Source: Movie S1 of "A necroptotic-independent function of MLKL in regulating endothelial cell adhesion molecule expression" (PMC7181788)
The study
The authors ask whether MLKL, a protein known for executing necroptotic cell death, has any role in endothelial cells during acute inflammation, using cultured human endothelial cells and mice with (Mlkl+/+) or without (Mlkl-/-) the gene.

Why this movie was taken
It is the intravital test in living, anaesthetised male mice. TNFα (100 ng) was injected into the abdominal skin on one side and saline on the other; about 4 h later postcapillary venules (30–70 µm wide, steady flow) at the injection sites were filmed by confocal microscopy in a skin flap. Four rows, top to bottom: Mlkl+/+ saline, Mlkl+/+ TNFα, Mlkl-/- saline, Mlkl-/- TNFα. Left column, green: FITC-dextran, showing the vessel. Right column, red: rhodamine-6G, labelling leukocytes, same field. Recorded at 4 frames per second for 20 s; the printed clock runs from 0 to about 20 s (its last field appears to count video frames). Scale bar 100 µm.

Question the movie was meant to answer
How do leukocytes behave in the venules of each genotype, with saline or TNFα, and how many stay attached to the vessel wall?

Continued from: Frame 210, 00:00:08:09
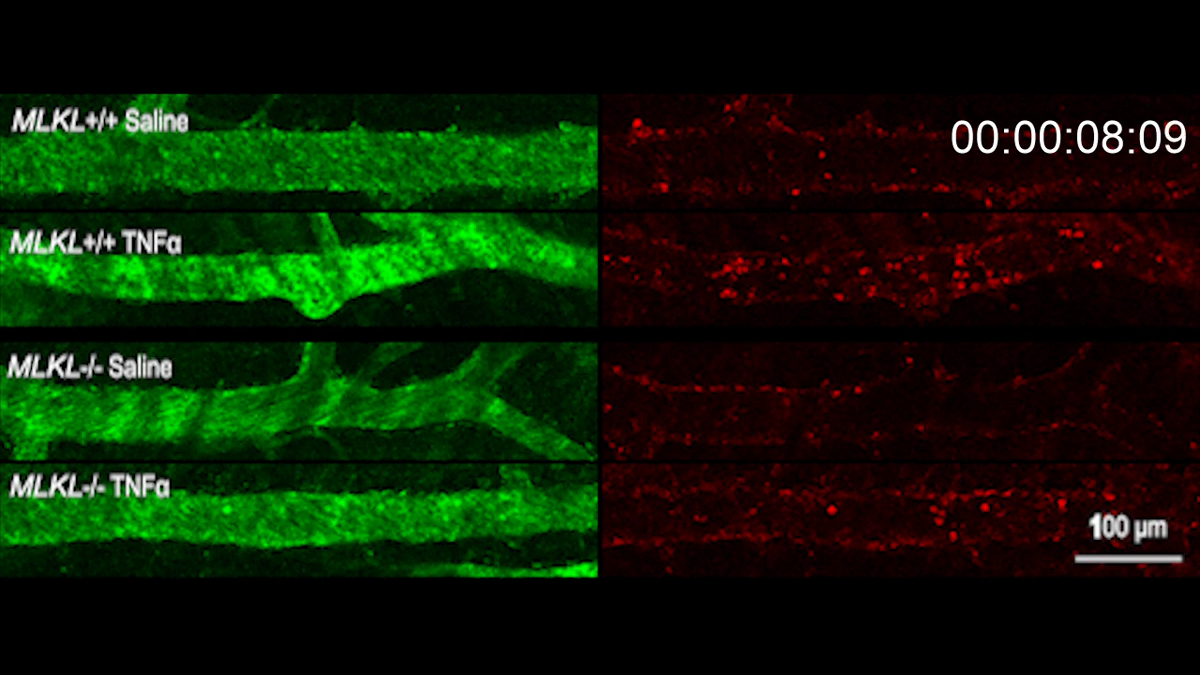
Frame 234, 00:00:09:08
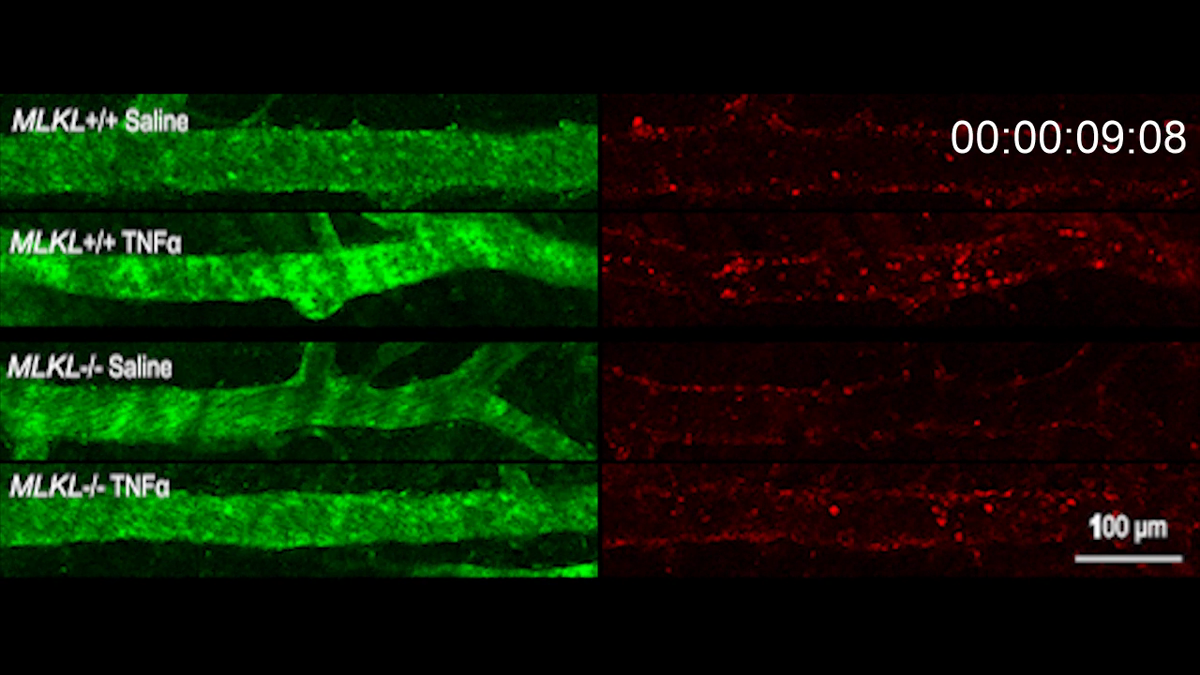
Leukocytes in the TNFα-treated venules keep holding while fresh blood passes them. In the Mlkl+/+ TNFα venule, both clusters stay put for another second as the fine dextran grain around them is repeatedly replaced, so about 9 s of resisting flow further supports integrin-mediated arrest there. The isolated cell at the bend instead keeps edging downstream, by about 10 µm since the start, as very slow rolling would. Small cells between the clusters still change, probably rolling or shifting focus.

In the Mlkl-/- TNFα venule, the two brightest isolated cells both shift about 2–3 µm in the flow direction. The tissue itself moves by less than a micrometre, so this is real creep, and slow rolling explains it better than arrest.

In the Mlkl+/+ saline venule, two cells near the lower wall each roll on by about 8 µm, while luminal cells change position too much to match confidently. In the Mlkl-/- saline venule, the slowed cell on the upper wall picks up again, moving about 9 µm, its companion rolls roughly 20 µm ahead of it, and another waits at the mouth of the side branch. These cells are interacting with the wall without staying.

Only three new exposures appear within this second, so the movie does update more slowly than it was recorded.

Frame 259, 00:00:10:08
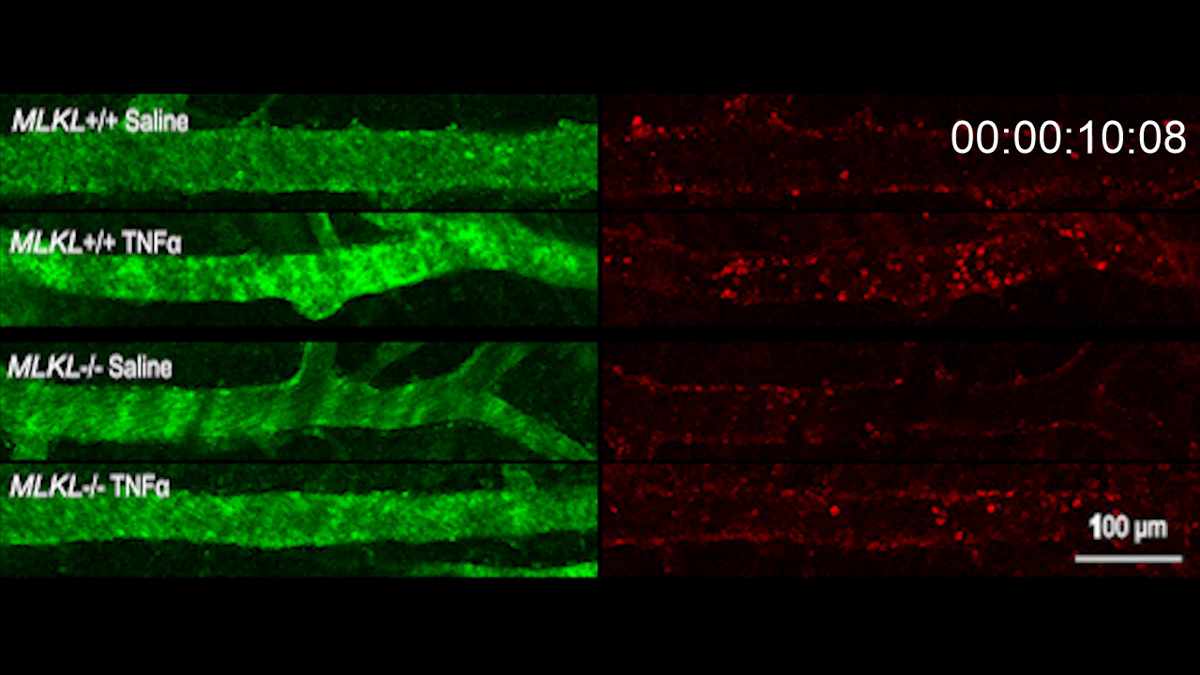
The TNFα-activated endothelium of the Mlkl+/+ venule still holds its leukocytes, and the larger cluster near the vessel bend now shows more bright cells, packed closer together. Rolling cells may be slowing beside those already held, perhaps helped by the disturbed flow around arrested cells, but a small focus change could also reveal cells already there. The other cluster stays put, and the isolated cell at the bend creeps on by about a micrometre, while small cells between the clusters come and go.

In the Mlkl+/+ saline venule, one luminal cell advances steadily by about 7–8 µm in this second, and a matching bright spot moves with it in the dextran channel. It is the cell that rolled past the stationary wall cell some seconds ago, so this is selectin-type rolling without arrest.

In the Mlkl-/- TNFα venule, the brightest isolated cell barely moves and another shifts no more than about 2–3 µm, while one neighbour remains fixed; lasting adhesion is again present but sparse. In the Mlkl-/- saline venule, the cell that had slowed on the upper wall rolls on about 18 µm, a small group of fainter cells shows farther downstream, and the next cell still sits at the side-branch mouth. They behave as rolling leukocytes, and none shows lasting capture.

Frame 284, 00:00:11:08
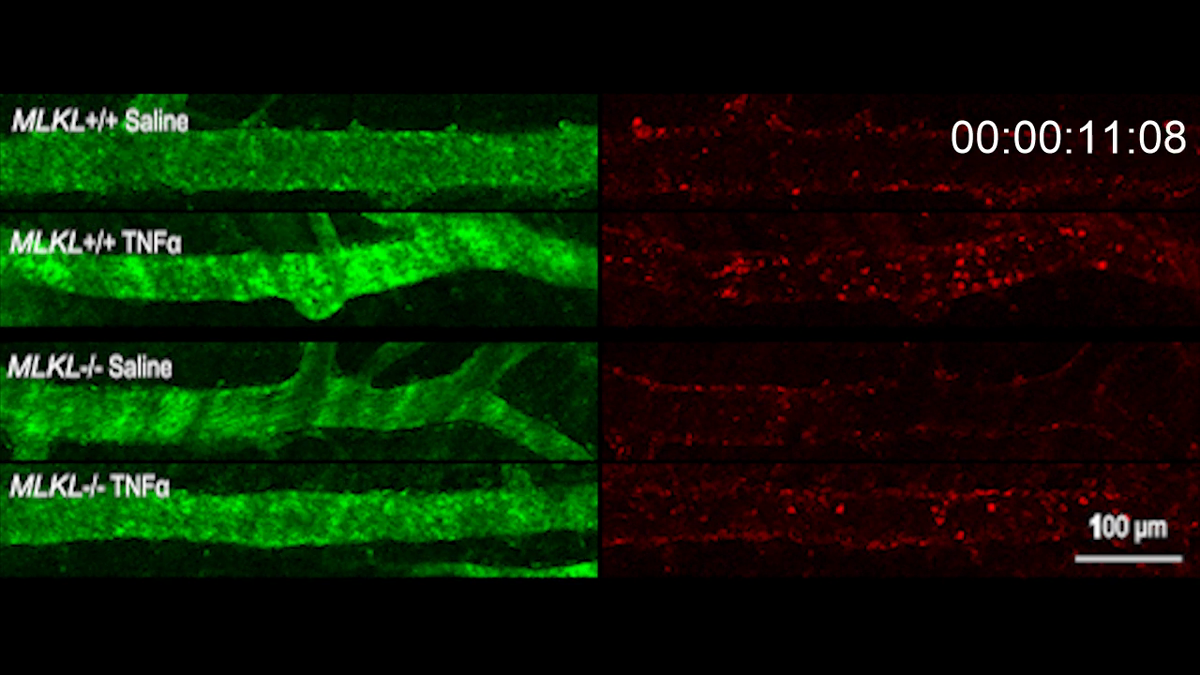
Leukocyte adhesion in the Mlkl-/- TNFα venule now looks less secure than I described. Its brightest isolated cell shifts about 5 µm, while another bright cell farther along moves by less than 2 µm. Unequal movement argues against simple tissue drift, so the first cell probably rolls in stops and starts, and I was too confident in calling its adhesion lasting.

In the Mlkl+/+ TNFα venule, both clusters persist for an eleventh second, although cells within them change in brightness and outline. The bright cell at the inner wall of the bend is still there, a micrometre or two farther on. The extra cells that briefly thickened the cluster near the bend no longer stand out, so it shows no lasting growth.

In the Mlkl+/+ saline venule, the luminal cell advances another 11 µm or so past stationary wall cells, continuing its selectin-type rolling. In the Mlkl-/- saline venule, the cell at the side-branch mouth enters the main vessel and rolls about 25 µm along the upper wall, while others continue downstream ahead of it. The last third of this second repeats one exposure, so its stillness is uninformative.

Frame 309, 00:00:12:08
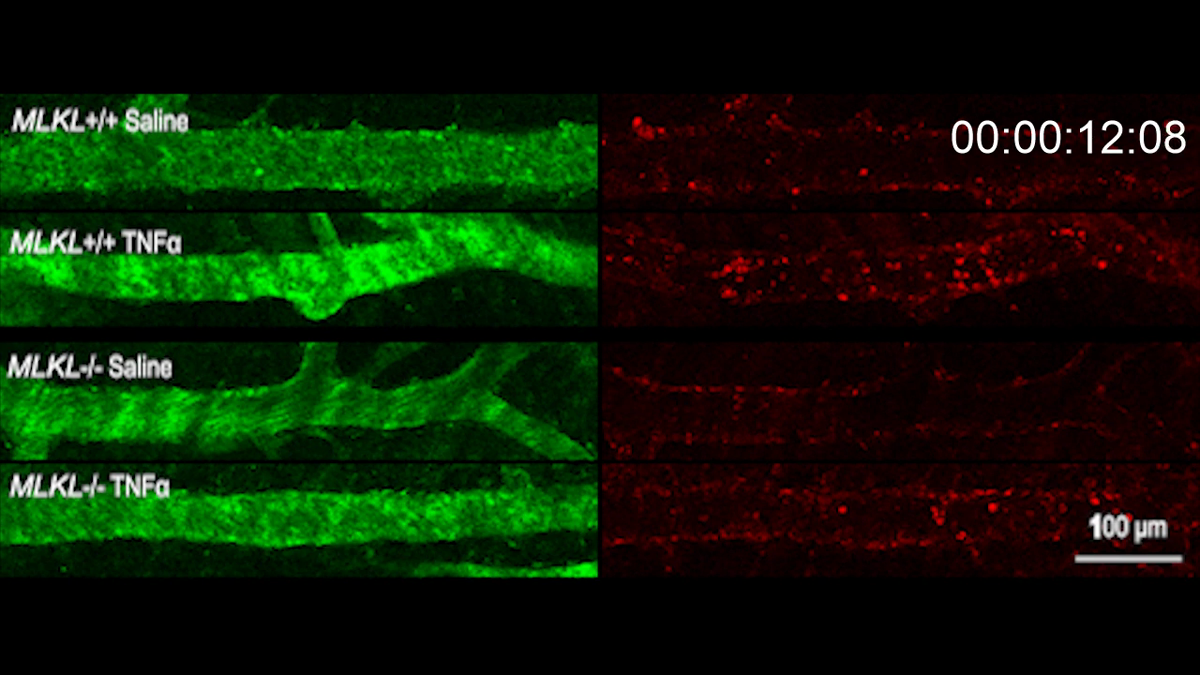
Blood flow keeps testing leukocyte adhesion, and the Mlkl+/+ TNFα endothelium resists it best. Both clusters hold for a twelfth second with no clear gain or loss of cells, and the isolated bright cell at the bend does not move measurably. In the Mlkl-/- TNFα venule two bright cells shift only about 1–3 µm; a third, bright a moment ago, is gone by the next exposure, so it was probably passing in the stream. In the Mlkl+/+ saline venule the luminal cell rolls on about 8 µm past a stationary wall cell.

In the Mlkl-/- saline venule, fine dextran streaks curve from the side branch into the main vessel, probably blood cells aligned along flow or smeared as they move during scanning. The leukocyte that entered from that branch follows the same route, rolling about 15 µm along the upper wall, and fainter cells roll ahead of it. A small vessel beneath sharpens while the branch dims, suggesting the tissue shifted slightly in depth, yet these cells can still be followed from exposure to exposure. No cluster of held cells has appeared. The final third of this second again repeats one exposure.

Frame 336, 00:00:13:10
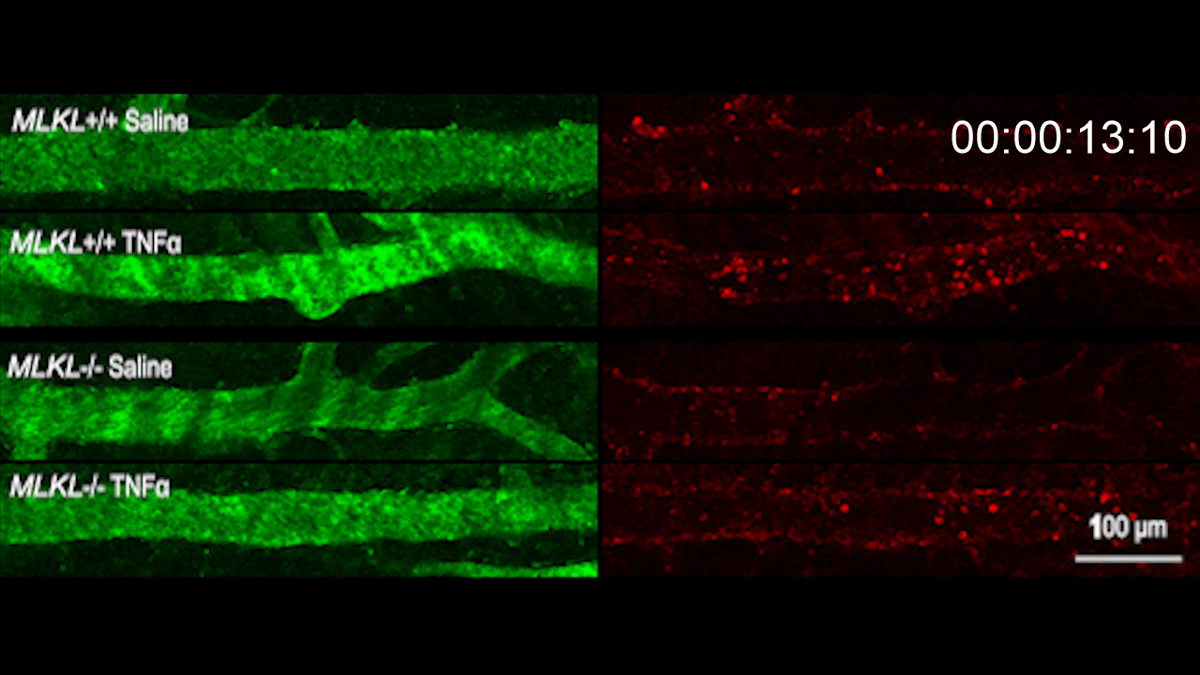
Leukocyte binding in the TNFα-treated venules survives another second of flow, while the saline venules show what unarrested rolling looks like. The Mlkl+/+ saline luminal cell advances about 15 µm, faster than before, past a wall cell that stays put. Uneven speed is expected when a few selectin bonds carry the load.

In the Mlkl+/+ TNFα venule, both clusters hold, and the bright cell at the bend's inner wall stays bright and creeps about a micrometre. Small cells around the clusters change from exposure to exposure, but a slight depth shift, perhaps from breathing, could swap some in and out of view, so I read neither gain nor loss of adhesion.

In the Mlkl-/- TNFα venule, the brightest isolated cell moves about 3 µm onward and the next hardly at all, while a third remains fixed. Slow rolling in stops and starts still describes the first cell. In the Mlkl-/- saline venule, a cell beside the upper wall rolls about 20 µm downstream with fainter cells ahead of it; no leukocyte cluster forms there.

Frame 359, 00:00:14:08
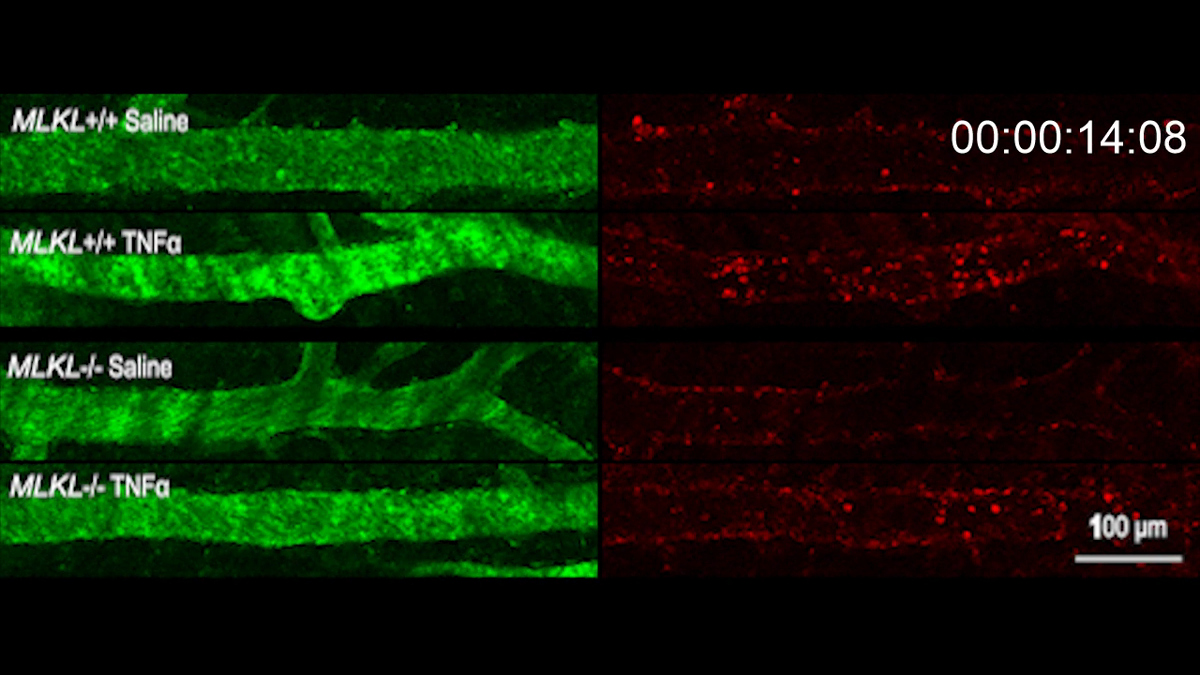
The Mlkl+/+ TNFα endothelium still holds both leukocyte clusters. The bright cell at the inner wall of the bend keeps its contact too, but it has edged about 15 µm downstream since the start, at under a micrometre a second. That is too fast for a firmly arrested cell to be ignored and far slower than the rolling in the saline venules, so it is probably slow rolling with integrins sharing the load. No clear change in the number of cells in either cluster accompanies it.

In the Mlkl+/+ saline venule, the luminal cell moves only about 6 µm, well below the previous second's 15 µm, consistent with rolling in which selectin bonds hold longer at some steps. A cell near the lower wall advances a similar distance in the same direction while other wall spots stay still, so it is rolling as well.

In the Mlkl-/- TNFα venule, the bright cells move about 1–3 µm and stay sparse. In the Mlkl-/- saline venule, the cell beside the upper wall rolls more than 10 µm further, and no lasting capture appears. The last third of this second again repeats one exposure.

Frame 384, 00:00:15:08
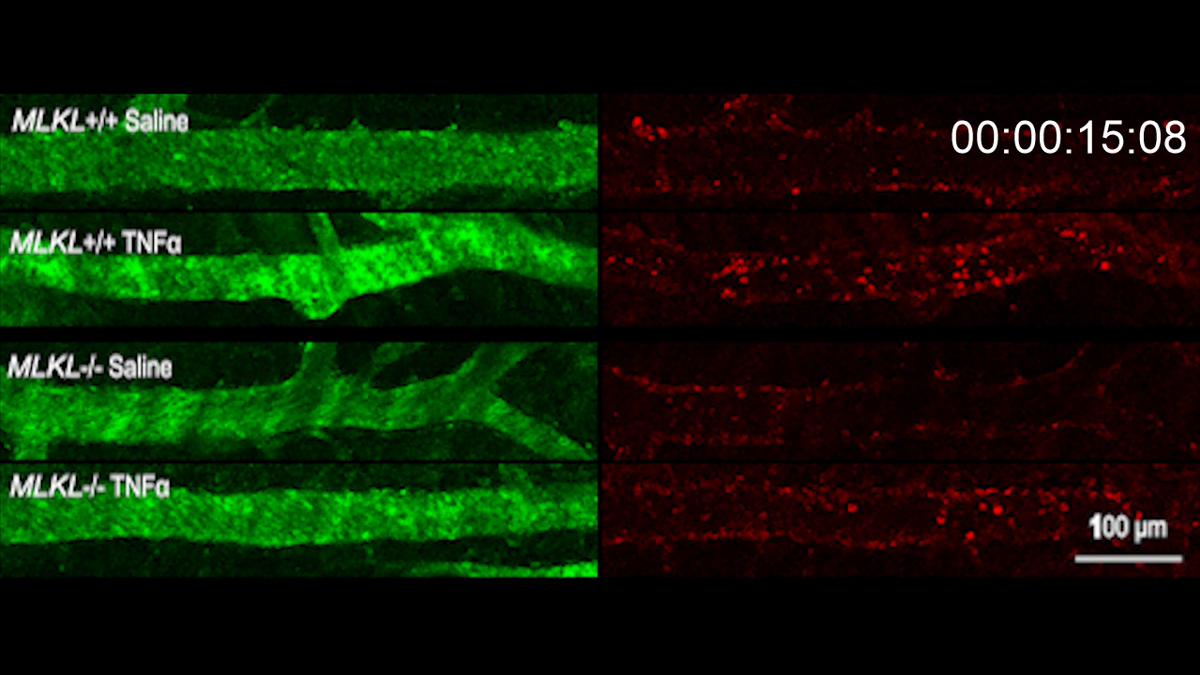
Selectin-type rolling continues in both saline venules. In the Mlkl+/+ one, the luminal cell advances roughly 9 µm and dims, while a cell at the lower wall stays put. Over the past several seconds its steps have ranged from about 6 to 15 µm per second, the uneven pace expected when a few short-lived bonds carry a cell far more slowly than the blood. In the Mlkl-/- saline venule, the cell beside the upper wall rolls a further 10 µm, with another well ahead of it, and no cluster forms.

The Mlkl+/+ TNFα endothelium still holds both clusters and the bend cell, with no clear change in the number of cells within or between the clusters. Small brightness changes accompany a shift in the side vessel's outline, probably a change of depth, so I do not count them as recruitment or loss.

In the Mlkl-/- TNFα venule, the brightest isolated cell creeps about 3 µm, a second about 1 µm and one near the lower wall about 3 µm, while their fixed neighbour does not move. Slow rolling beside firmer attachment therefore still fits. The last third again repeats one exposure.

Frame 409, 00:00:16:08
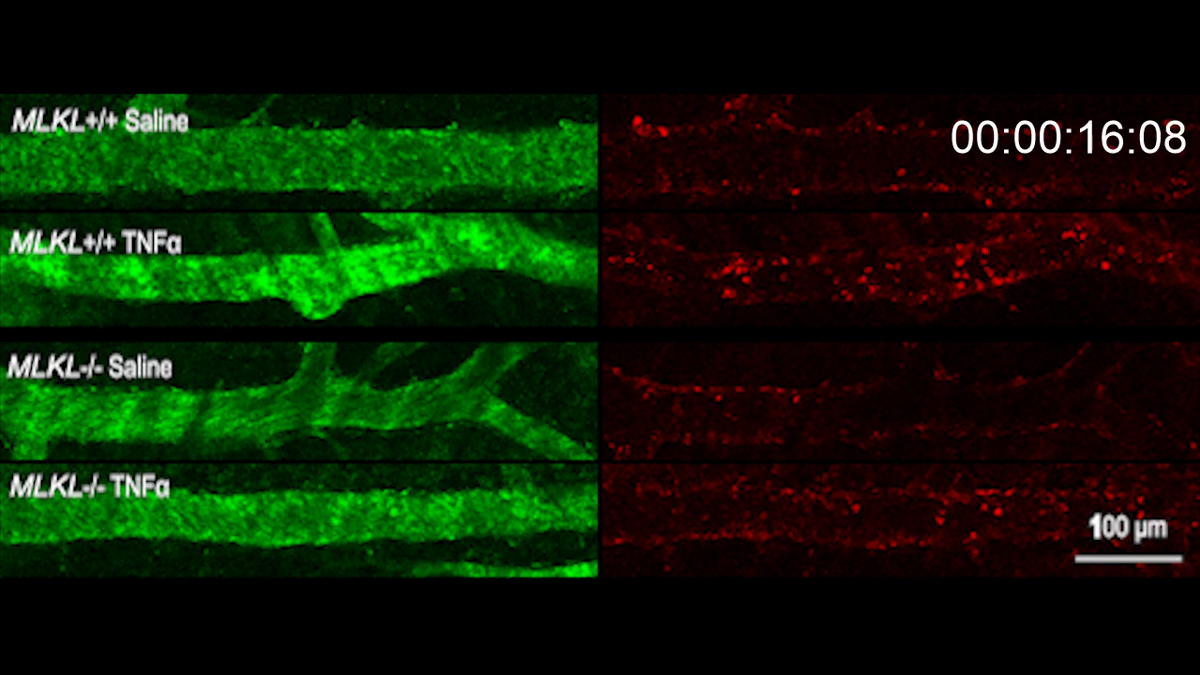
Moving blood still fails to dislodge the leukocyte clusters in the Mlkl+/+ TNFα venule. The fine dextran grain, which marks passing blood cells that exclude the dye, is renewed in every exposure, while both clusters keep their places for a sixteenth second, as integrin-mediated arrest would predict. The bend cell keeps its slow creep. The broader oblique dark bands that cross this lumen and the Mlkl-/- saline lumen have kept nearly the same places throughout, so they are probably shadows of overlying tissue and say nothing about flow or inflammation; my early link between coarse mottling and inflammation is therefore weak.

In the Mlkl+/+ saline venule, the luminal cell rolls on about 7 µm past a stationary wall cell. In the Mlkl-/- TNFα venule, the most prominent cells shift only about 1–5 µm while others dim, so attachment remains sparse and partly slow rolling. In the Mlkl-/- saline venule, two cells roll along the upper wall, by roughly 12 and 20 µm, and neither stops. The last third again repeats one exposure.

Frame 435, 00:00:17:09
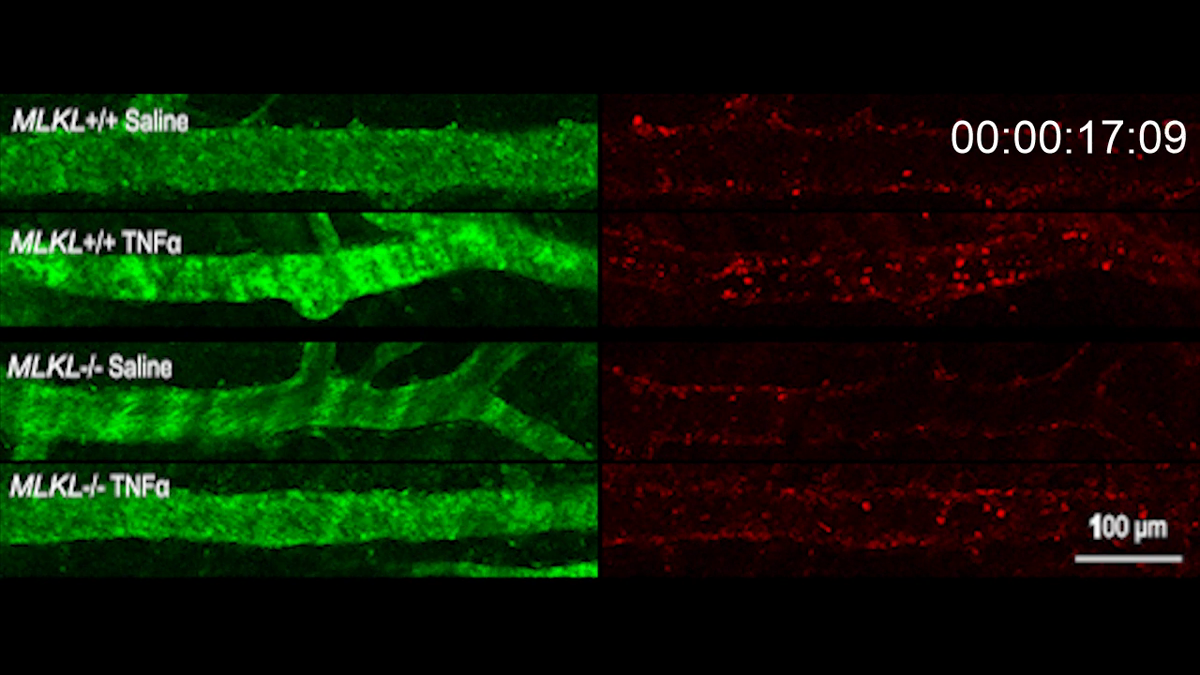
Leukocyte rolling in the Mlkl+/+ saline venule slows but does not clearly stop. The luminal cell advances only about 4–5 µm, near the bottom of its earlier range, and the bright spot that accompanies it in the dextran channel makes the same small step while wall cells stay put. A few longer-lived selectin bonds could cause this; one slow second does not show integrin arrest.

In the Mlkl+/+ TNFα venule, both clusters hold for a seventeenth second while the fine dextran grain around them is renewed, and the bend cell scarcely moves. In the Mlkl-/- TNFα venule, by contrast, the brightest isolated cell advances about 8–9 µm, two others about 3–4 µm the same way, and one neighbour not at all, which fits slow rolling beside firmer attachment. Several other cells dim there, through detachment or a focus change. In the Mlkl-/- saline venule, two or three leukocytes ride along the upper wall, the clearest moving about 14 µm, and none is held. The last third again repeats one exposure.

